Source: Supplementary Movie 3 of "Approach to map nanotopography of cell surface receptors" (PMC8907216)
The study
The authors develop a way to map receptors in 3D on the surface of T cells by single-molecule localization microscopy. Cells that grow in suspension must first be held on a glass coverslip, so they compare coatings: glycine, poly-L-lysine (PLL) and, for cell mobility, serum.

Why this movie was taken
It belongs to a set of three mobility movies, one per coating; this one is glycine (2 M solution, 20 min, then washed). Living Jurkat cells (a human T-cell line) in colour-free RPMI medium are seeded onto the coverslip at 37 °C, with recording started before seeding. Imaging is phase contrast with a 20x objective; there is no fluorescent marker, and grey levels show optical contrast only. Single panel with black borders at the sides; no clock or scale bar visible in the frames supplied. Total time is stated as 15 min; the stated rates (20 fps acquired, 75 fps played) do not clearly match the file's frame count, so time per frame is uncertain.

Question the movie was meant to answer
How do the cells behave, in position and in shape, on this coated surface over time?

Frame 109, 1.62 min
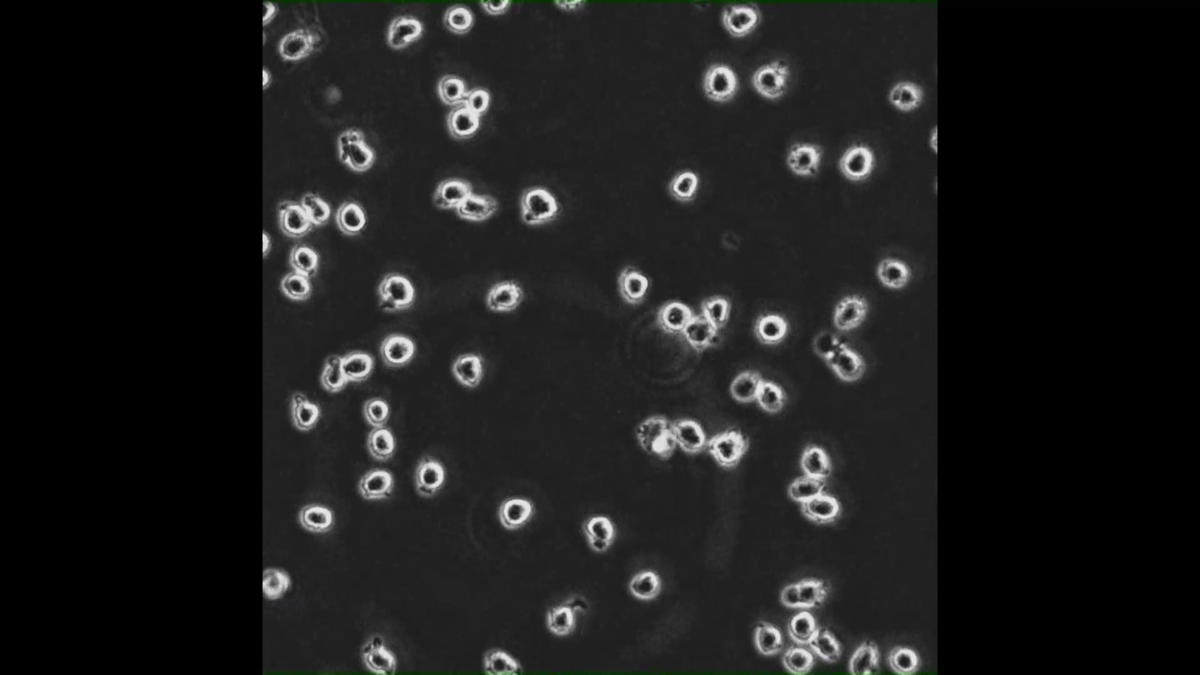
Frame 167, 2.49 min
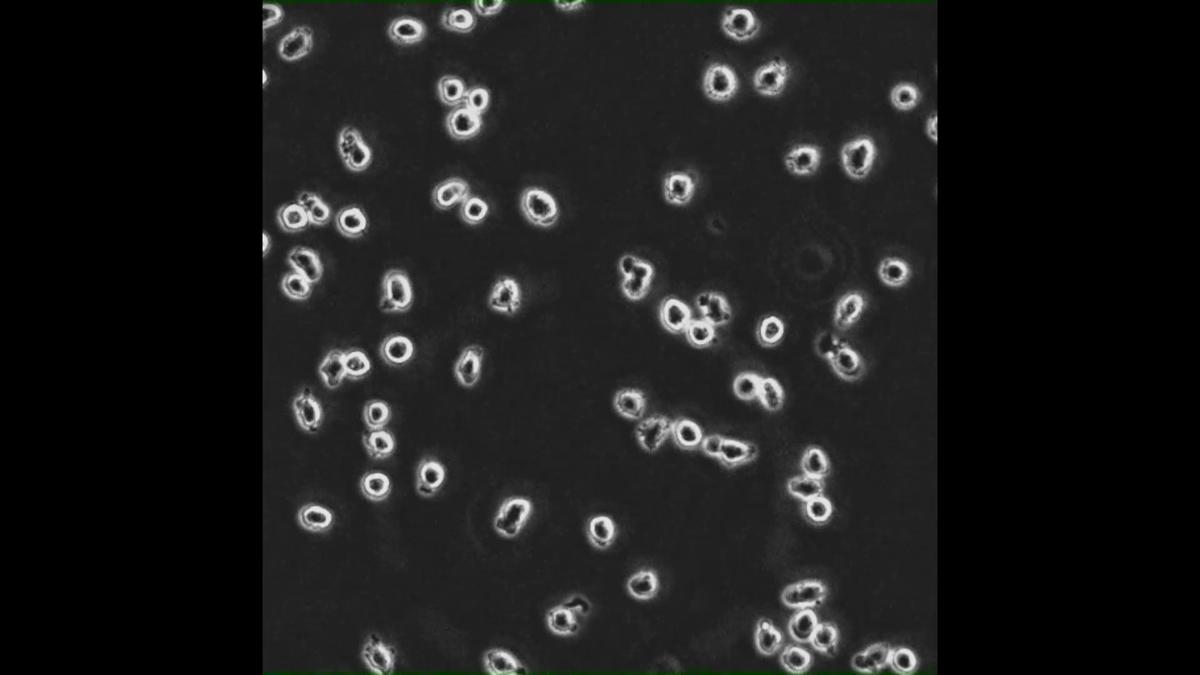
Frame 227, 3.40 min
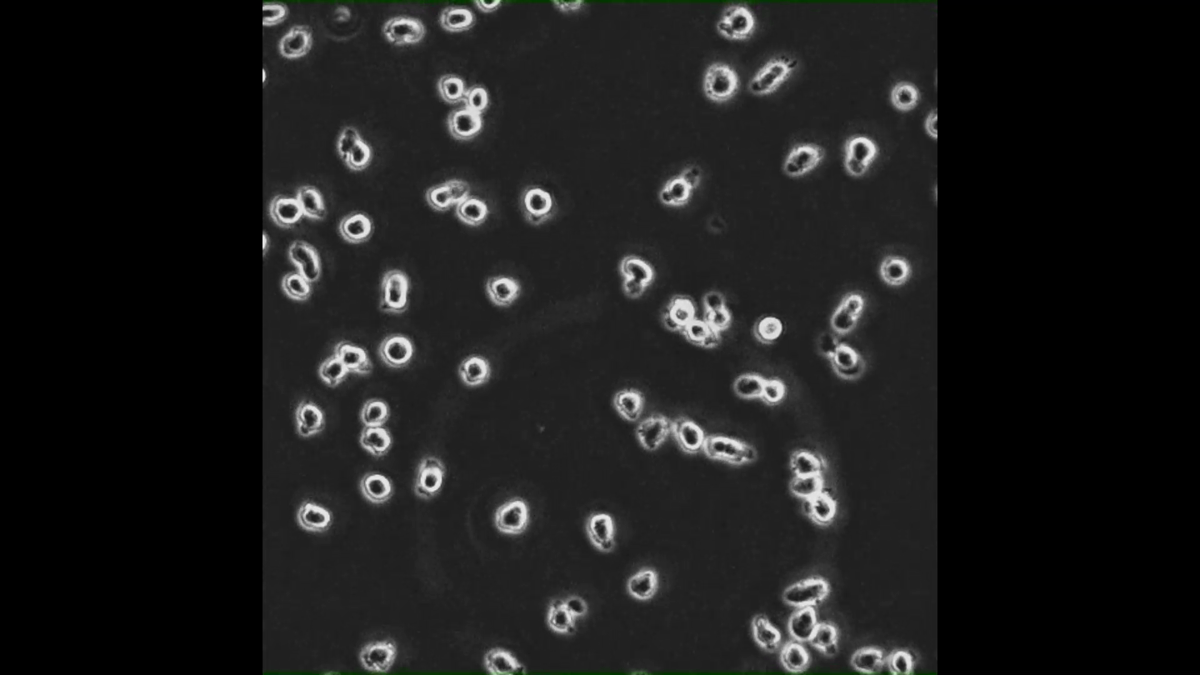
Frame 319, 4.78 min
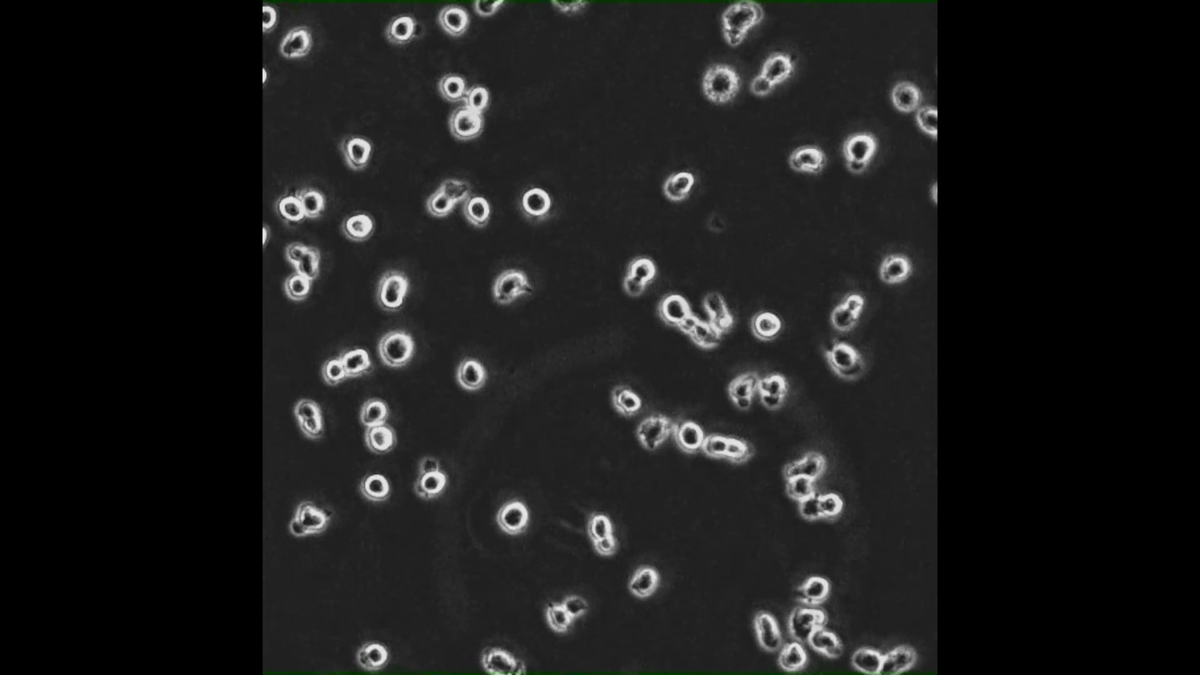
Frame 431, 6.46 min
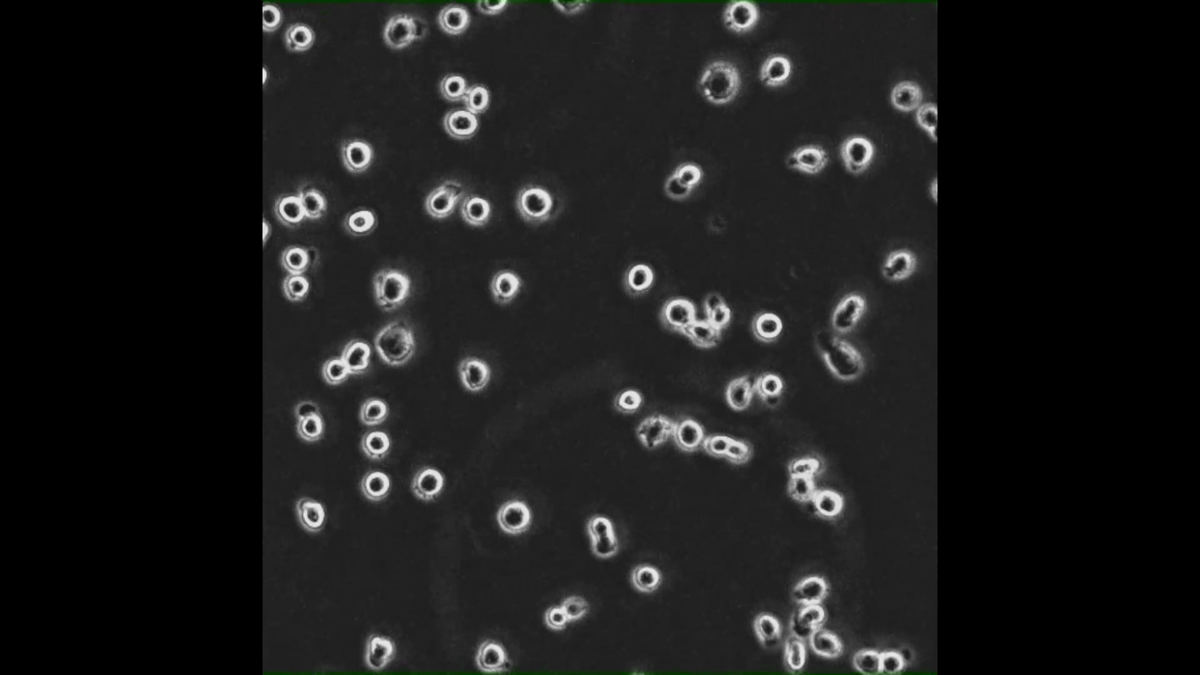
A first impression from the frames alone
Lobing comes first and loss of the rounded form follows, on a surface with no known adhesion ligand. Seen: cells are often lobed or elongated at about 1.6-5 min. From about 5 min single cells become broader, dimmer and granular, and by 10 min many have, while centres barely move. Known: glycine carries no adhesive motif, and other work reports that nonspecific glass contacts can flatten or trigger T cells. Inference: blebbing may bring bare membrane to the glass until contacts accumulate and cortical tension falls, giving delayed spreading without a ligand. This matters because the coating was meant to hold cells with their surface intact, and receptor maps could depend on minutes since landing. Swelling or leakage could also lower phase contrast.

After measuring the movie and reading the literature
T cells lobe early, then lose their halo
In one movie of cultured T cells on glycine-coated glass, about three quarters of the cells that could be followed lost their bright halo without moving away, minutes after an early lobed phase, but how much a cell lobed did not predict whether it changed.

No test of cause was possible: contact, volume, viability and tension are not recorded in these cells, and there is only one glycine phase-contrast movie. What follows is a description of about 37 tracked cells plus an inference.

After landing, Jurkat cells on glycine lobe and retract for several minutes while staying in place. Elongated outlines peak at half of objects around 3.5-5 min, though about 0.4 remain elongated later. Of 37 cells followed, 28 then lose halo brightness, 28 gain area and 23 do both, at times spread from 5 to 13 min, and none recovers its halo. A fixed debris speck keeps its contrast during the main fall, and seven neighbours keep their halo, so focus or exposure is not the cause. The observation stands.

The proposed mechanism does not. The amount of early lobing predicts neither dimming nor area gain. Lobing comes before dimming in 25 of 28 cells, but shuffling cells gives 24, and 9 of 29 dimming cells never passed the lobing threshold. Serum cells lobe yet 1 of 13 dims. An intervening compact stage, which I first thought general, holds in 8 of 20 cells. Lobing therefore looks like a common response to landing.

The likeliest meaning of halo loss is flattening by nonspecific attachment. Swelling or leakage remains open: five cells dimmed without broadening. The paper's dead-cell dye ranks PLL above glycine, opposite to dimming, which argues against death as the main cause. The paper's single glycine TIRF cell reaches its widest contact at about 4-6 min and then shrinks, so late dimming need not be first contact.

Halo loss is commoner in the glycine movie than in the PLL movie, 23/40 against 7/53 after alignment to first sighting, but area gain does not differ, and 8 of 13 serum cells also pass the area criterion. I therefore do not claim greater spreading on glycine.

The source describes arrest, protrusion, ruffled contacts and weaker, later calcium; I found no measurement of the phase movies. Its drawing of a cell on glycine is already flattened. The nearest result, lag then spreading of Jurkat cells on ligand, and blebbing that ends before spreading in other cells, make this a new case of known behaviour. Same-cell IRM, phase and viability imaging on the authors' replicates would decide it.

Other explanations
1. Blebbing causes the spreading: about 10%. For: time order. Against: no per-cell prediction (37 cells), shuffled order 23.9 versus 25 of 28, and lobing in serum cells that do not dim.

2. Swelling, leakage or death: about 20% as the main cause, likely in some cells. For: phase contrast cannot separate thinning from dilution; 5 cells dim without broadening; granular ghosts are seen on PLL. Against: read from the plot, dead-cell dye marks about 15% on glycine and about 20% on PLL at 10 min (Fig 1g), while dimming ranks 28/37 against 12/45. Different experiments; no dye in this movie.

3. Focus drift or exposure: about 3% as the main cause. For: onsets cluster near 7-8 min, and debris contrast slips about 10% after 9 min. Against: debris steady to 8.1 min, 7 neighbours keep their halo, stable background.

4. Exchanged coating labels: under 5%. The PLL file loses more shape activity (0.135 to 0.060) than the glycine file (0.112 to 0.079), as the authors describe.

5. Weak activation: about 5% as a separate cause, but it may drive the main explanation. The glycine calcium traces in Fig S7 peak late, roughly 8 min by eye, and the paper reports nonspecific stimulation in almost all Jurkat cells on every surface. Timing coincidence only.

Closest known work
Nearest opened: PMC4657482. Jurkat cells on pMHC ligand make transient contacts for about 2 min, spread within 2-3 min, then contact slowly shrinks. Same: lag then spreading. Differs: specific ligand, IRM, and no spreading on an irrelevant pMHC. What is left as new: a later loss of whole-cell halo on a coating meant to be inert, with per-cell timing and no link to lobing.

PMC6414319 (opened): freshly plated stem cells and other lines stop blebbing, then attach and spread. Same order; differs in cell type, matrix and hour scale, and there blebbing hinders attachment.

PMC8322097 (opened): Jurkat on bare glass, PLL and OKT3; flattening greatest on OKT3; no glycine, no lobing sequence.

PMC8907216 (opened, source): contact texture, arrest and protrusions; not this sequence.

Abstracts only: PMC2581916, PMC6310885, phases of fibroblast spreading; PMC13450421, ligand-free T-cell activation by nanopore contacts.

A paper on resting T cells and PLL was searched for twice and not found.

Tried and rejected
Lobing as predictor of change: none in glycine, PLL or serum. A general lobed, then compact, then broad sequence: only 8/20 on glycine, so withdrawn as a rule. Greater spreading on glycine than PLL: area does not differ. Later landing on PLL as the reason for less dimming: aligned comparison keeps the difference. First-seen time against dimming time: rho 0.20, p=0.32, weak because landings are close together. First debris check hit a cell; repeated correctly. First segmentation gave no output; the next broke dim cells, so a lower threshold was used for tracks. Not possible here: contact area, volume, viability or tension in the same cells; glycine replicates.

